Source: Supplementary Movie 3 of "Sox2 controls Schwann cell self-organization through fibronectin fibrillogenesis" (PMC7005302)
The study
The authors use the rat Schwann cell line RSC96, which has almost undetectable Sox2 protein, and make clones overexpressing Sox2 by retroviral infection. They compare the cells' arrangement, adhesion and migration in two-dimensional culture.

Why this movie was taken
It shows the wild-type cells (SCwt), without added Sox2, in maintenance medium containing 10% serum; a companion movie shows a Sox2-overexpressing clone. Cells were labelled with a cell tracker dye; the blue signal over the grey transmitted-light image is presumably this dye, though the colour is not stated. The coloured numbers and lines appear to be tracks of individual chosen cells, drawn with tracking software (MTrackJ is named in the methods). Single panel, 10 frames, 25 min apart, described as 4 hours. The authors count 624 cells in frame 1. The methods give a 10X objective for live imaging. No scale bar or clock is visible.

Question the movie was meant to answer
How do wild-type Schwann cells move, and how much of the substrate do they cover, over a few hours?

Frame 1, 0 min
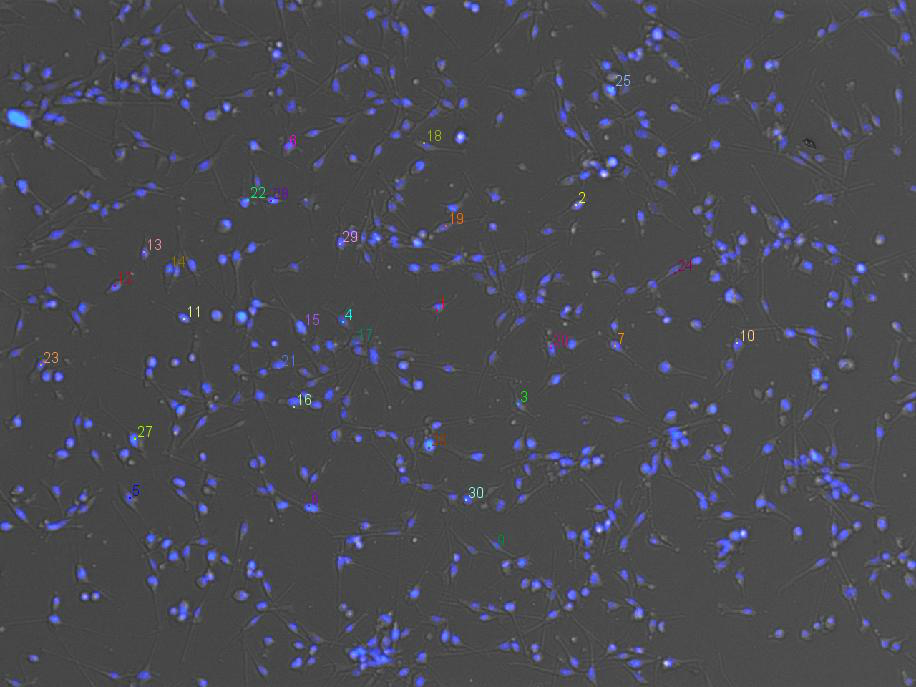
These are RSC96 Schwann cells, a rat glial line growing without the axons they would ensheathe in a nerve. Each cell has a compact body and long, thin processes, built on microtubules and actin, that grip the substrate through integrins. Cultured Schwann cells usually move by extending a leading process and drawing the body and nucleus after it, with myosin II most active in that process (PMC3522601); serum supplies adhesive proteins such as fibronectin as well as growth signals. In nerve repair, Sox2 brings N-cadherin to cell junctions, so that Schwann cells that would otherwise repel each other migrate as cords (PMC11052573). This line has almost none, so the movie sets the baseline: how cells move, and how much surface they cover, without added Sox2.

At the start the population is attached, polarised and only partly spread. Many cells are spindle-shaped, with one or two processes several body lengths long, while the tracker dye fills mainly the small bodies. Some 624 cells (the authors' count) still leave much of the substrate bare, because slender cells cover little area. Single cells lie between tight clumps, some with processes radiating outward, yet bodies have only about 15% more neighbours within two body lengths than random placement would give. Mutual adhesion is therefore weak at most, and some clumps may be chance crowding. Some rounded cells are probably weakly attached, dividing or dying; one frame cannot tell which. The numbered cells have only starting points, so motility is still unknown.

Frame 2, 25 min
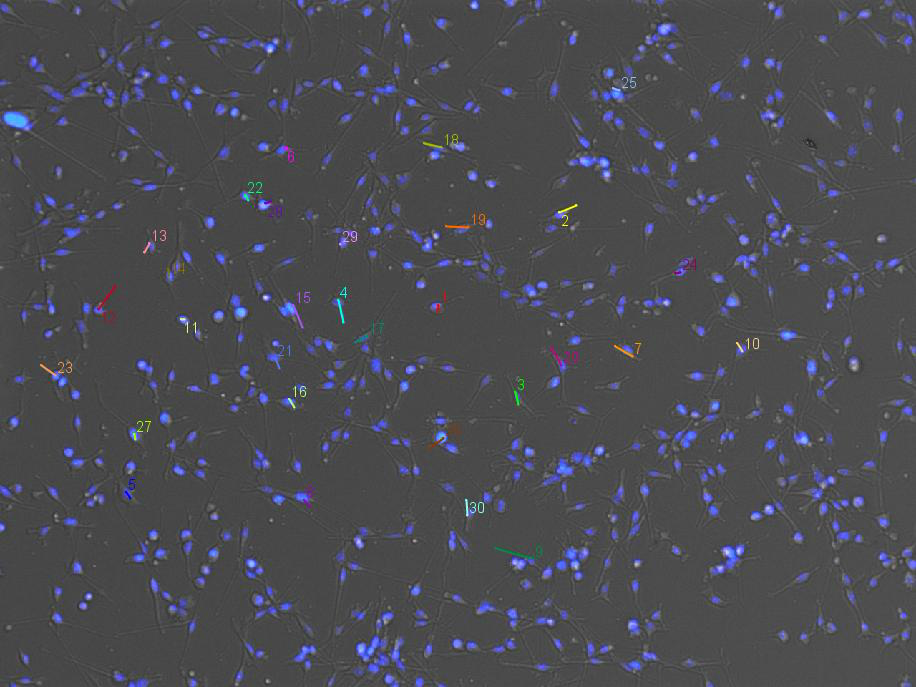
The Schwann cells are actively motile, and within 25 minutes many bodies have moved a body length or more. Cell 9 goes farthest, ending beside a small group, while cells 11 and 29 barely move. Headings differ: 18 and 19 travel roughly opposite to 2, and 4 and 12 diverge. With no shared direction, each cell is probably following its own adhesions and polarity rather than a common gradient; stage drift would have shifted all of them together.

Cell 7's body advances along the side where its process already pointed, which fits a process anchoring ahead while actomyosin pulls the body after it, though the interval is too long to show those steps. Some clumps loosen as others stay tight or gather, so contacts between these Sox2-poor cells seem reversible. Large areas remain bare: movement so far redistributes the slender cells without clearly increasing coverage.

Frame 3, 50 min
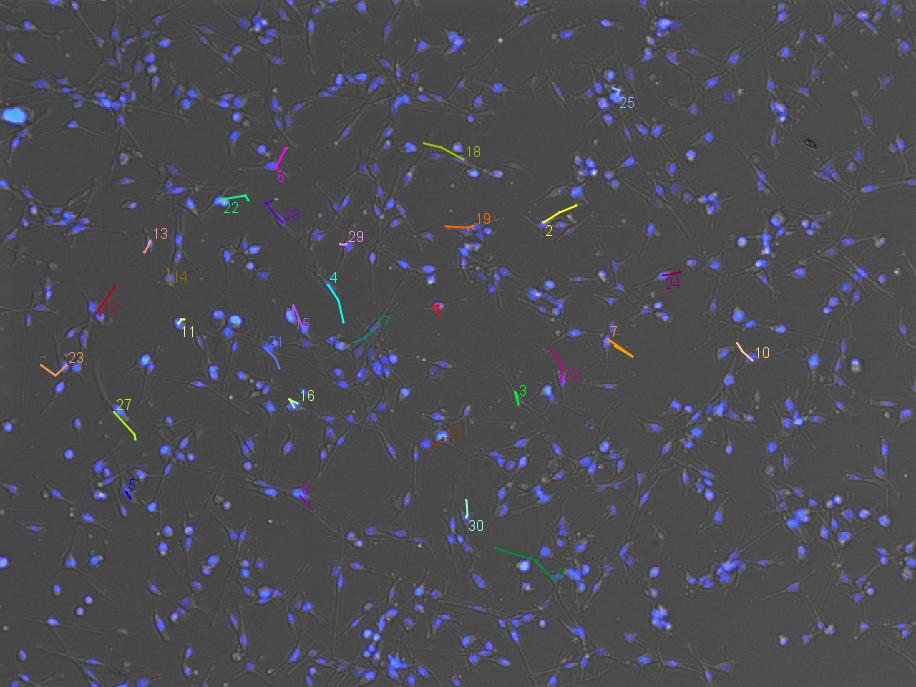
The Schwann cells keep moving, but individual cells switch between persistent runs, pauses and turns. Cells 2, 4 and 18 hold their headings, while 22 and 27, almost still before, each travel a body length or more. Cell 12 now stalls, and 19 slows as it nears neighbours. Cell 7 backtracks past its starting point, so its polarity reversed within one interval. In a bipolar cell, the likely mechanism is competition between the two processes. When adhesions at one tip weaken, the opposite end can take over Rac-driven protrusion and pull the body back; in other cultured Schwann cells, some reverse in this way, the trailing process becoming the leader, after the leading process collapses (PMC3522601).

Cell 9 veers toward a cluster and reaches its edge, while a compact group upstream of it, between cells 3 and 9, opens into separated cells. Joining and leaving together support reversible contacts, either weak adhesion or chance crowding. Thin processes now occupy about 30% more of the substrate than at 0 min, so the cells are probably extending them into the gaps as they crawl. Large bare areas persist, and the total surface covered has not clearly grown.

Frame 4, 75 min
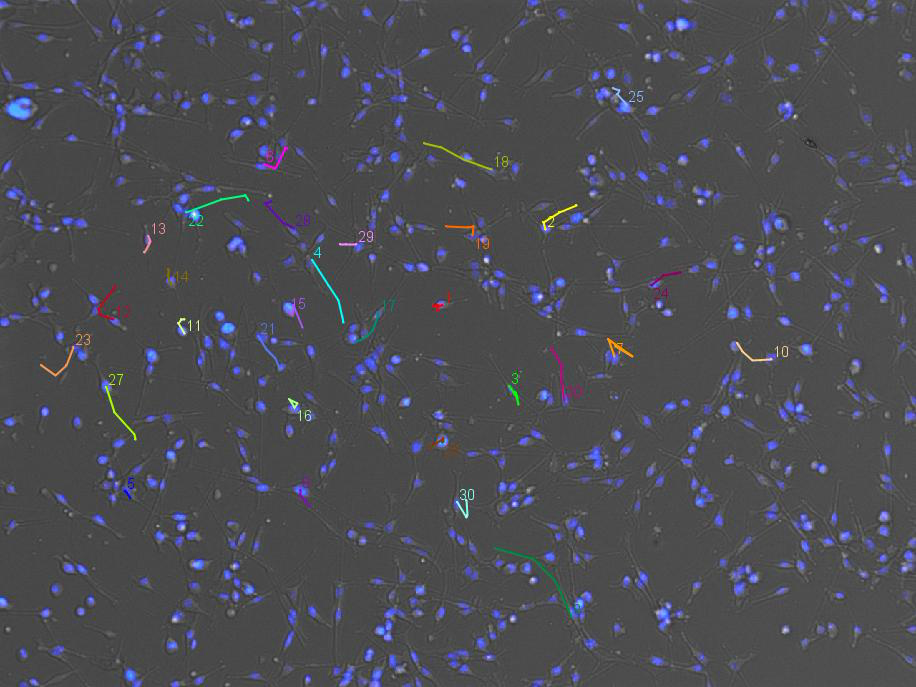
The Schwann cells now differ clearly in persistence. Cells 4, 18, 20, 22 and 27 keep their headings, and cell 9 follows a smooth curve to a position within a group, so their front-rear polarity has probably outlasted 25 minutes. Cell 2 stalls after its straight run, 19 remains nearly still beside its neighbours, 10 and 12 turn, and 30 reverses. Cell 7 turns again, now lying against another cell; contact may be redirecting it, but its earlier reversal shows that turning does not always follow such crowding. Neighbouring cells still choose different directions, again arguing against a shared gradient.

Groups are remodelling too. Below cell 10, a crowded knot opens into a looser chain of cells, while lower down an elongated group resolves into a tighter cluster with separate cells nearby. Some contacts thus release within one interval as others hold, perhaps through modest cell-cell adhesion competing with traction on the substrate. The slender cells still leave wide bare areas, with no obvious gain in coverage.

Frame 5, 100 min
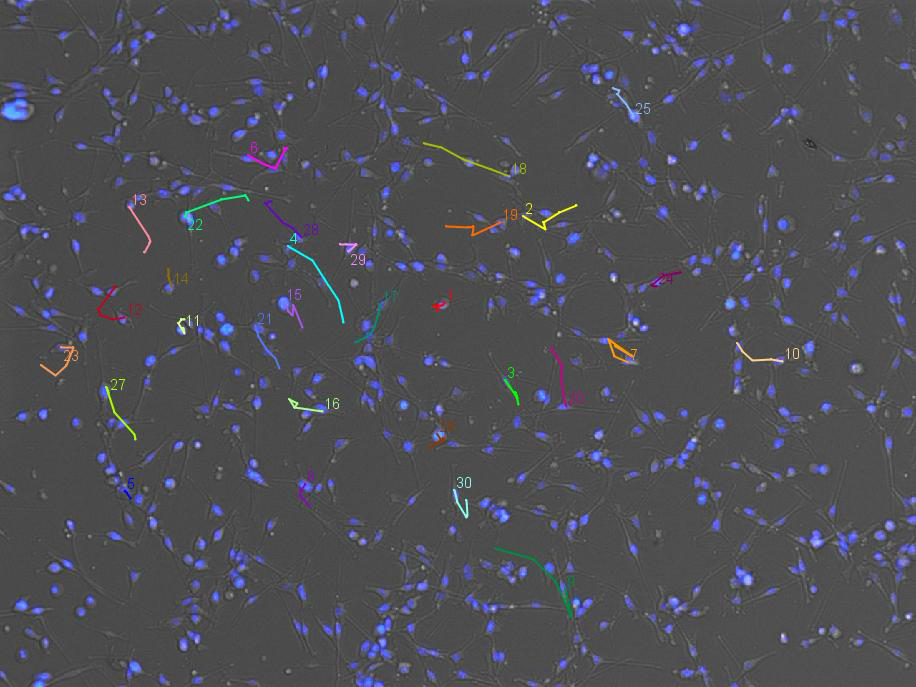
The Schwann cells are exchanging roles between running and resting, so fast and slow cells do not look like fixed subtypes. Cells 13 and 16, which had hardly left their starting points, each make a sudden run. Cell 19 moves off after pausing, while 20, 22 and 27 nearly stop after sustained runs. Cell 2's track also jumps ahead, but hardly any dyed body lies at its new point, so that step may not belong to the same cell. Only a few, such as 4 and 18, keep advancing. Intermittent runs like these probably reflect cycles of process anchoring, body traction and adhesion release, although frames 25 minutes apart cannot resolve those steps.

Cell 9 backs out along its incoming path after reaching the group. Other cultured Schwann cells usually retract and turn away on touching one another, a contact inhibition carried by N-cadherin and Slit (PMC11052573). Contact may have repolarised cell 9 in this way, or its opposite process may simply have won. Cell 7 loops back near its start. Near cell 8, neighbours appear to gather while the crowd below cell 17 loosens. Thin processes now occupy roughly 1.7 times the area they did at 0 min: the cells have stretched out, probing more of the substrate, though a slight focus change could add to this. Because processes are so narrow, much substrate is still bare and total coverage shows no clear gain.

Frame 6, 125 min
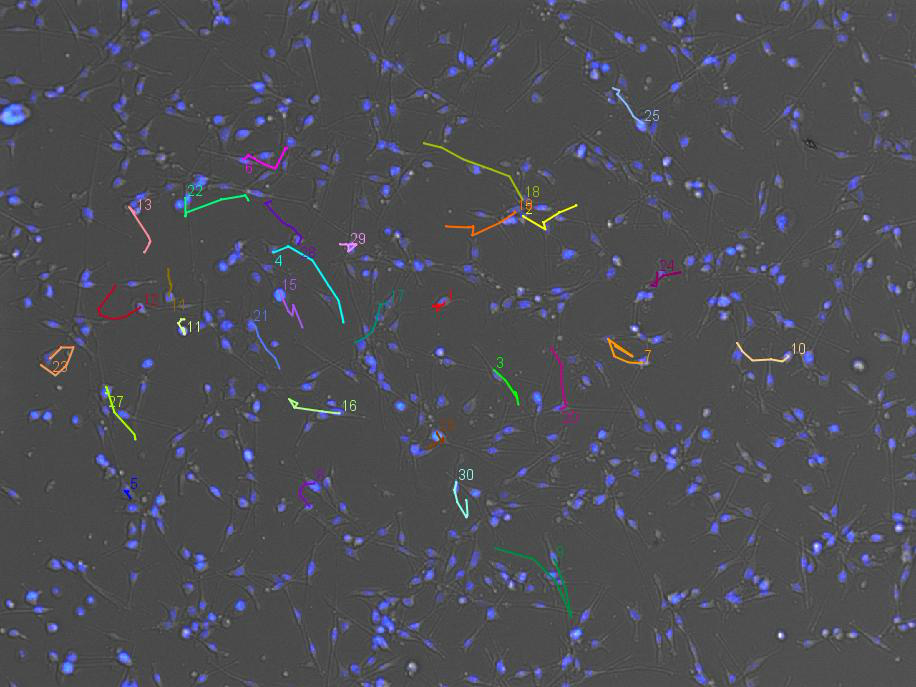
The Schwann cells are mostly turning, slowing or doubling back rather than spreading outward. Cell 18, among the most persistent, bends sharply and meets 19, which has come in from another side; the track of 2 also ends there, though its identity became doubtful in the previous interval. Mutual adhesion or process contact could hold these bodies together, but so could chance crossing. Cell 9 instead continues retreating from its group, so its reversal was probably a lasting switch of polarity rather than a brief recoil. The group it left has itself largely scattered, which fits contacts that repel as well as hold. Cell 27 stays in place, 23 nearly closes a loop, and 13 stalls after its single run, while 3 and 16 continue forward.

Below cell 10, the chain of bodies is replaced by a compact cluster with radiating processes, while the column beside its starting point separates. Pulling along anchored processes could draw bodies together wherever contacts outlast traction. This local exchange leaves wide bare areas and no clear gain in coverage.

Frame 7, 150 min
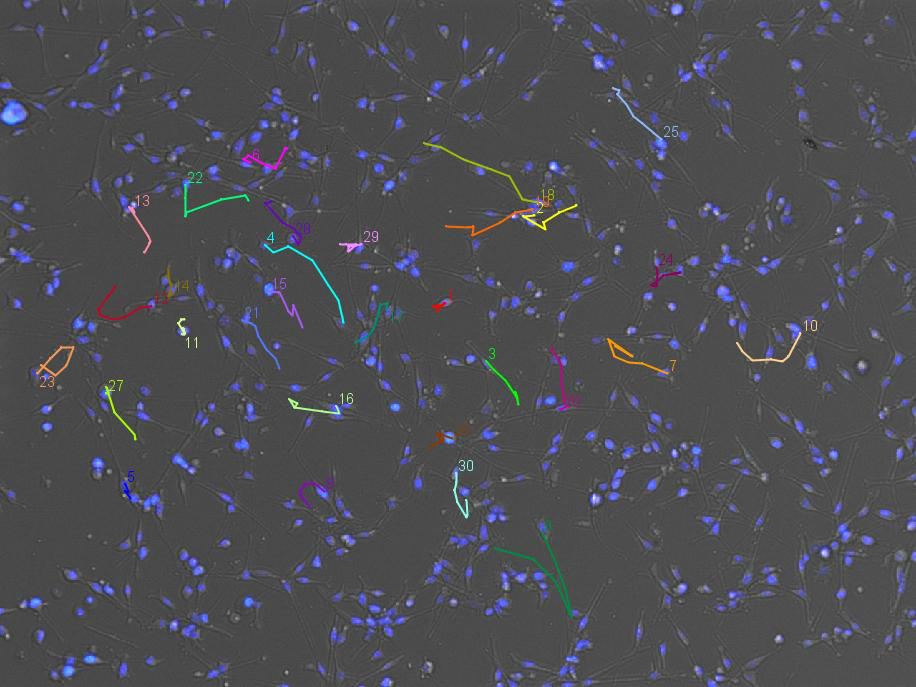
The Schwann cells mostly make short steps, with a few sustained runs. Cell 9 keeps retreating from its group, and 25 holds its heading. Cell 7, after its earlier loop, now makes real net progress, so frequent reversal is not a fixed trait. Cell 3 creeps along the line of a process lying ahead of it, consistent with a leading process guiding the body. Cell 20 remains stalled, with long, thin processes stretching to either side across its former path; opposing anchorage may be balancing the pull on its body.

Cells 18 and 19 stay together and shift the same way, and a body labelled 2 lies beside them. That favours contact over chance crossing, though 25 minutes is too brief to show firm adhesion, and the bodies are too crowded to follow each one with certainty. Elsewhere contacts release: the row of bodies below them loosens and a touching pair near cell 24 separates. Wide bare areas persist, without clear gain in coverage.

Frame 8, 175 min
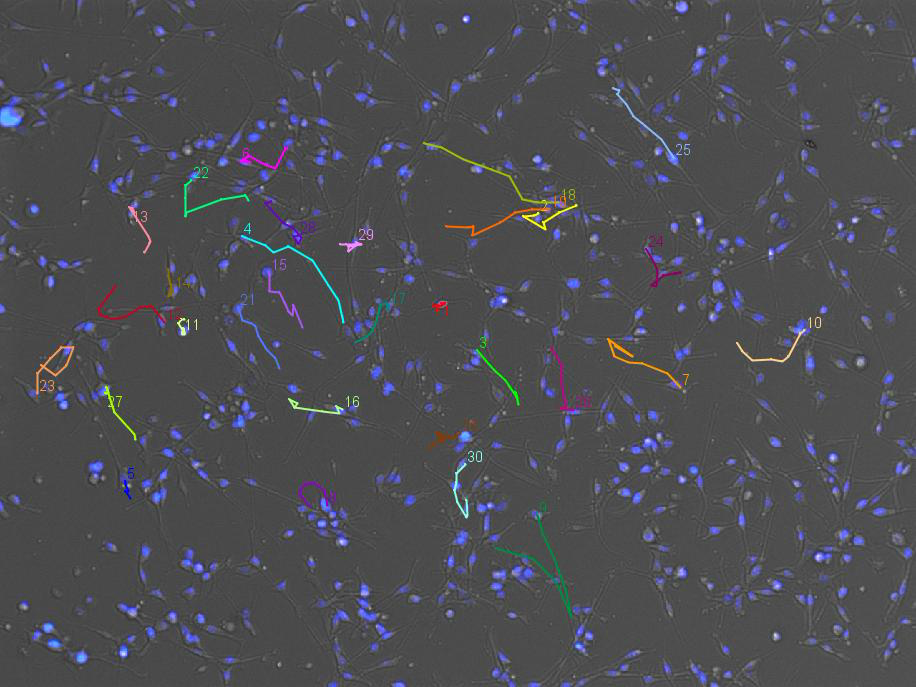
The Schwann cells draw together in two places within one interval. The scattered bodies between cells 27 and 16 converge into a compact group with processes radiating from its edge, and cell 8 finishes its arc inside a tighter knot of neighbours. Probably, actomyosin pulls bodies in along touching processes and cell-cell adhesion, perhaps through N-cadherin as in other Schwann cells, holds them. Two other explanations remain open. The first group closes around a few refractile, barely dyed particles, perhaps remains of a dead cell that attract or trap its neighbours. And across the field, bodies have only about a fifth more neighbours within two body lengths than random placement would give, so independent wandering would also bring some cells together. Grouping of this kind therefore does not require high levels of Sox2, but it is not proof of adhesion either.

The opposite change occurs nearby: a touching pair beyond cell 5 gives way to a spaced chain of spindle cells. Cells 4, 7 and 25 keep their headings, and 18 and 19 still shift together, but 9 slows, 10 nearly stops and 27 stays where it was. Clustering packs bodies without spreading them, so wide bare areas remain.

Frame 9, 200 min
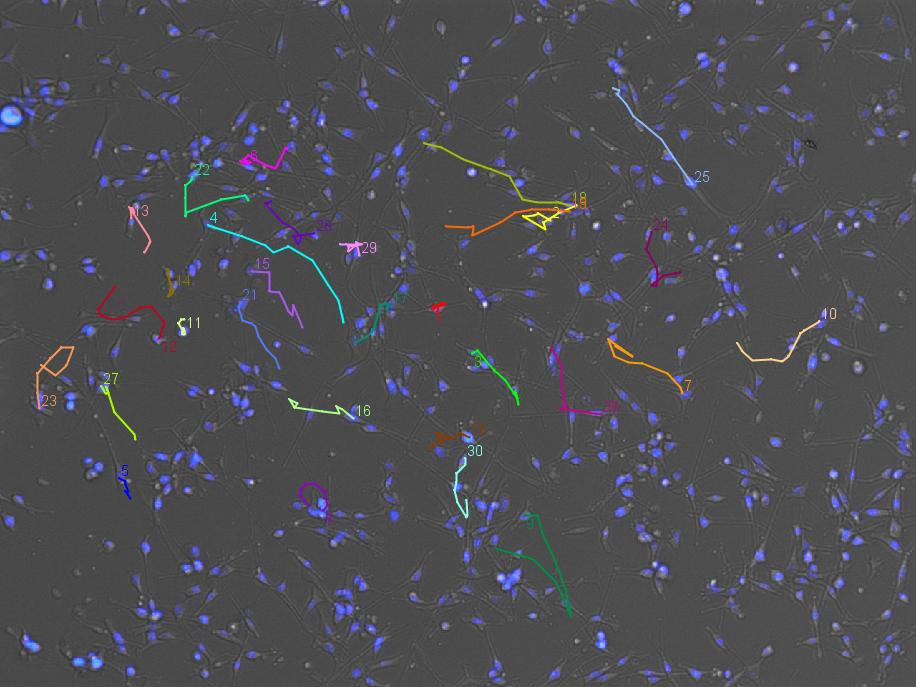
Cell 20 breaks its long stall: its body slides more than a body length to one side, along the line of the thin process it had kept stretched there. That fits the proposed balance of opposing anchors tipping one way, probably as adhesions on the other side weaken and actomyosin pulls the body along. Cells 4 and 25 still hold their headings, cell 9 shifts sideways after its retreat, and cells 3 and 7 slow.

Below cell 9, within the V of its path, loosely spaced bodies close into a tight knot, and another small cluster forms nearby toward the edge of the crowd. Cell 8's knot also stays together, as do 18, 19 and 2, so some contacts in these low-Sox2 cells outlast 25 minutes. Elsewhere, the compact pair above cell 3 opens into a more stretched arrangement. Adhesion and traction thus keep redistributing bodies, with wide bare areas remaining.

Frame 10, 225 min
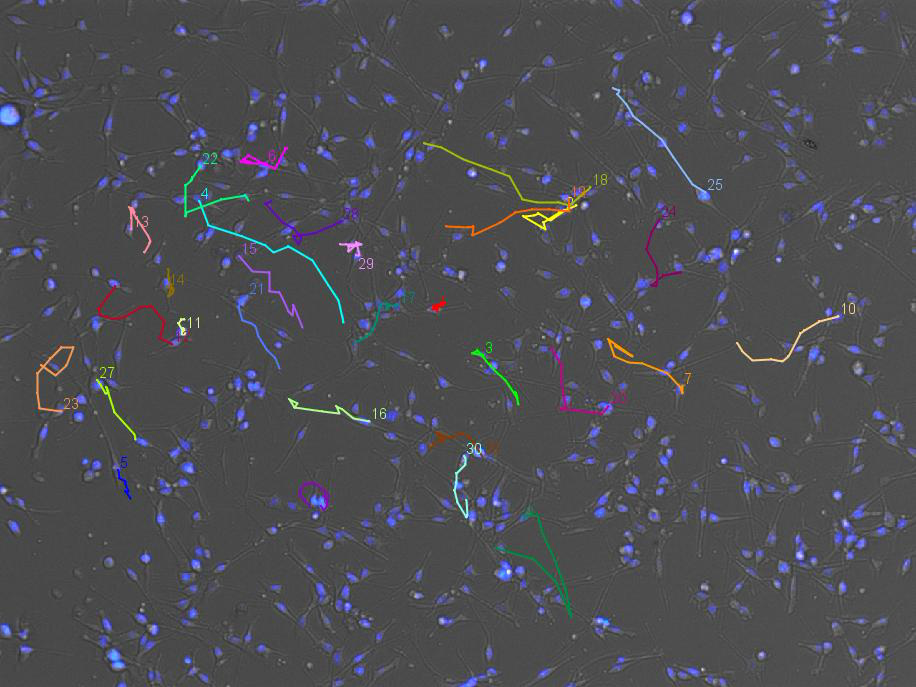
The Schwann cells end the movie still running, pausing and turning, with no common heading. Cells 15, 16 and 28 advance by a body length or more, 4 continues but bends, 6 doubles back and 23 turns sharply. Cell 25 slows, while 3, 7 and 9 barely move. Cell 20 makes only a short step after its slide, but its body now looks plumper, perhaps because tension between its processes has eased; overlap with a neighbour could look the same.

The knot within cell 9's path holds, although one body now sits apart at its edge, cell 8's group persists, and several bodies close into a new clump beside the point where 9 had turned. Cells 18, 19 and 2 shift roughly the same way again, 18 farthest. In contrast, the crowd between cells 7 and 9 opens into a looser column. Contacts in these low-Sox2 cells therefore vary in lifetime, probably as adhesion and traction compete, and gains and losses balance: bodies are still only slightly more clustered than chance, much as at 0 min. Over 225 minutes, largely individual movement rearranges the cells and lengthens their thin processes without clearly increasing the total surface covered; wide bare areas remain.

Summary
These RSC96 Schwann cells, with almost no Sox2, move largely as individuals. In cultured Schwann cells, a leading process draws the body after it through myosin II (PMC3522601); frames 25 minutes apart fit this but cannot show the steps. At 0 min the cells are slender and partly spread. By 50 min cells 2, 4 and 18 run steadily while 7 has reversed. Roles then change: 13 and 16 start suddenly at 100 min as others stop, and 9 retreats from the group it had joined. Over the first 100 min the thin processes come to occupy roughly 1.7 times their starting area. Cells 18 and 19 meet at 125 min and stay close to the end, with a body labelled 2 beside them. Groups tighten near 8, and between 27 and 16, at 175 min, and a knot forms within the path of 9 at 200 min, while other clusters loosen. Overall clustering stays only slightly above chance. Adhesion, contact repulsion and traction probably compete, giving contacts of varied lifetime. By 225 min the cells are rearranged, still without a common heading.

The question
The movie answers this partly. Movement is clear: by 225 min the 30 tracked cells have moved a median of about six body lengths from their starts. Cells 4, 18 and 25 travel farthest, while 1, 11, 14 and 29 remain near their starts and 2 and 8 loop back to theirs. Headings show no significant shared direction, and the 50, 75 and 225 min frames show pauses, turns and reversals. The tracked cells were chosen, so they may not represent all 624, and cell 2's track is uncertain from 100 min. Coverage: cells and visible processes occupy about a fifth of the field throughout, with no clear net gain, although the processes lengthen early; a slight focus change could add to that. The tracker dye weakens with time, so bodies alone would falsely suggest shrinkage. In the companion movie, the Sox2-overexpressing cells are broad and flat, fill nearly all of the substrate, and often move side by side along curved paths. Large bare areas therefore belong to the wild-type culture, but one field of one clone cannot show that Sox2 alone makes the difference. Without a scale bar, absolute speed cannot be judged.

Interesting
First, cell 9 reverses on reaching a group (75 to 175 min), and 7 and 30 also double back. Cell 9 leaves close to its incoming path but then diverges from it into a V, which speaks against simply re-using matrix it deposited. It may have been repelled by contact, as other cultured Schwann cells are (PMC11052573), or a bipolar cell may swap its leading process. Confidence is high for the reversals, low for the cause. Test with faster imaging of contacts, a Rac reporter, and Slit2/3 knockdown.

Second, cells 18 and 19, with a body labelled 2, stay close from 125 min and shift roughly together. This could be a small adhesive unit that moves together; confidence is low to moderate, since only one such group shows it and the crowded bodies are hard to tell apart. Test with faster imaging, comparison with randomised tracks, and N-cadherin blocking, remembering that N-cadherin carries repulsion as well as adhesion.

Third, cell 20 stalls between opposed processes (150 min), then slides along one (by 200 min). Balanced anchors may hold a body until one side yields; confidence is low to moderate. Test by laser-cutting one process, or by traction force microscopy with and without myosin inhibition.

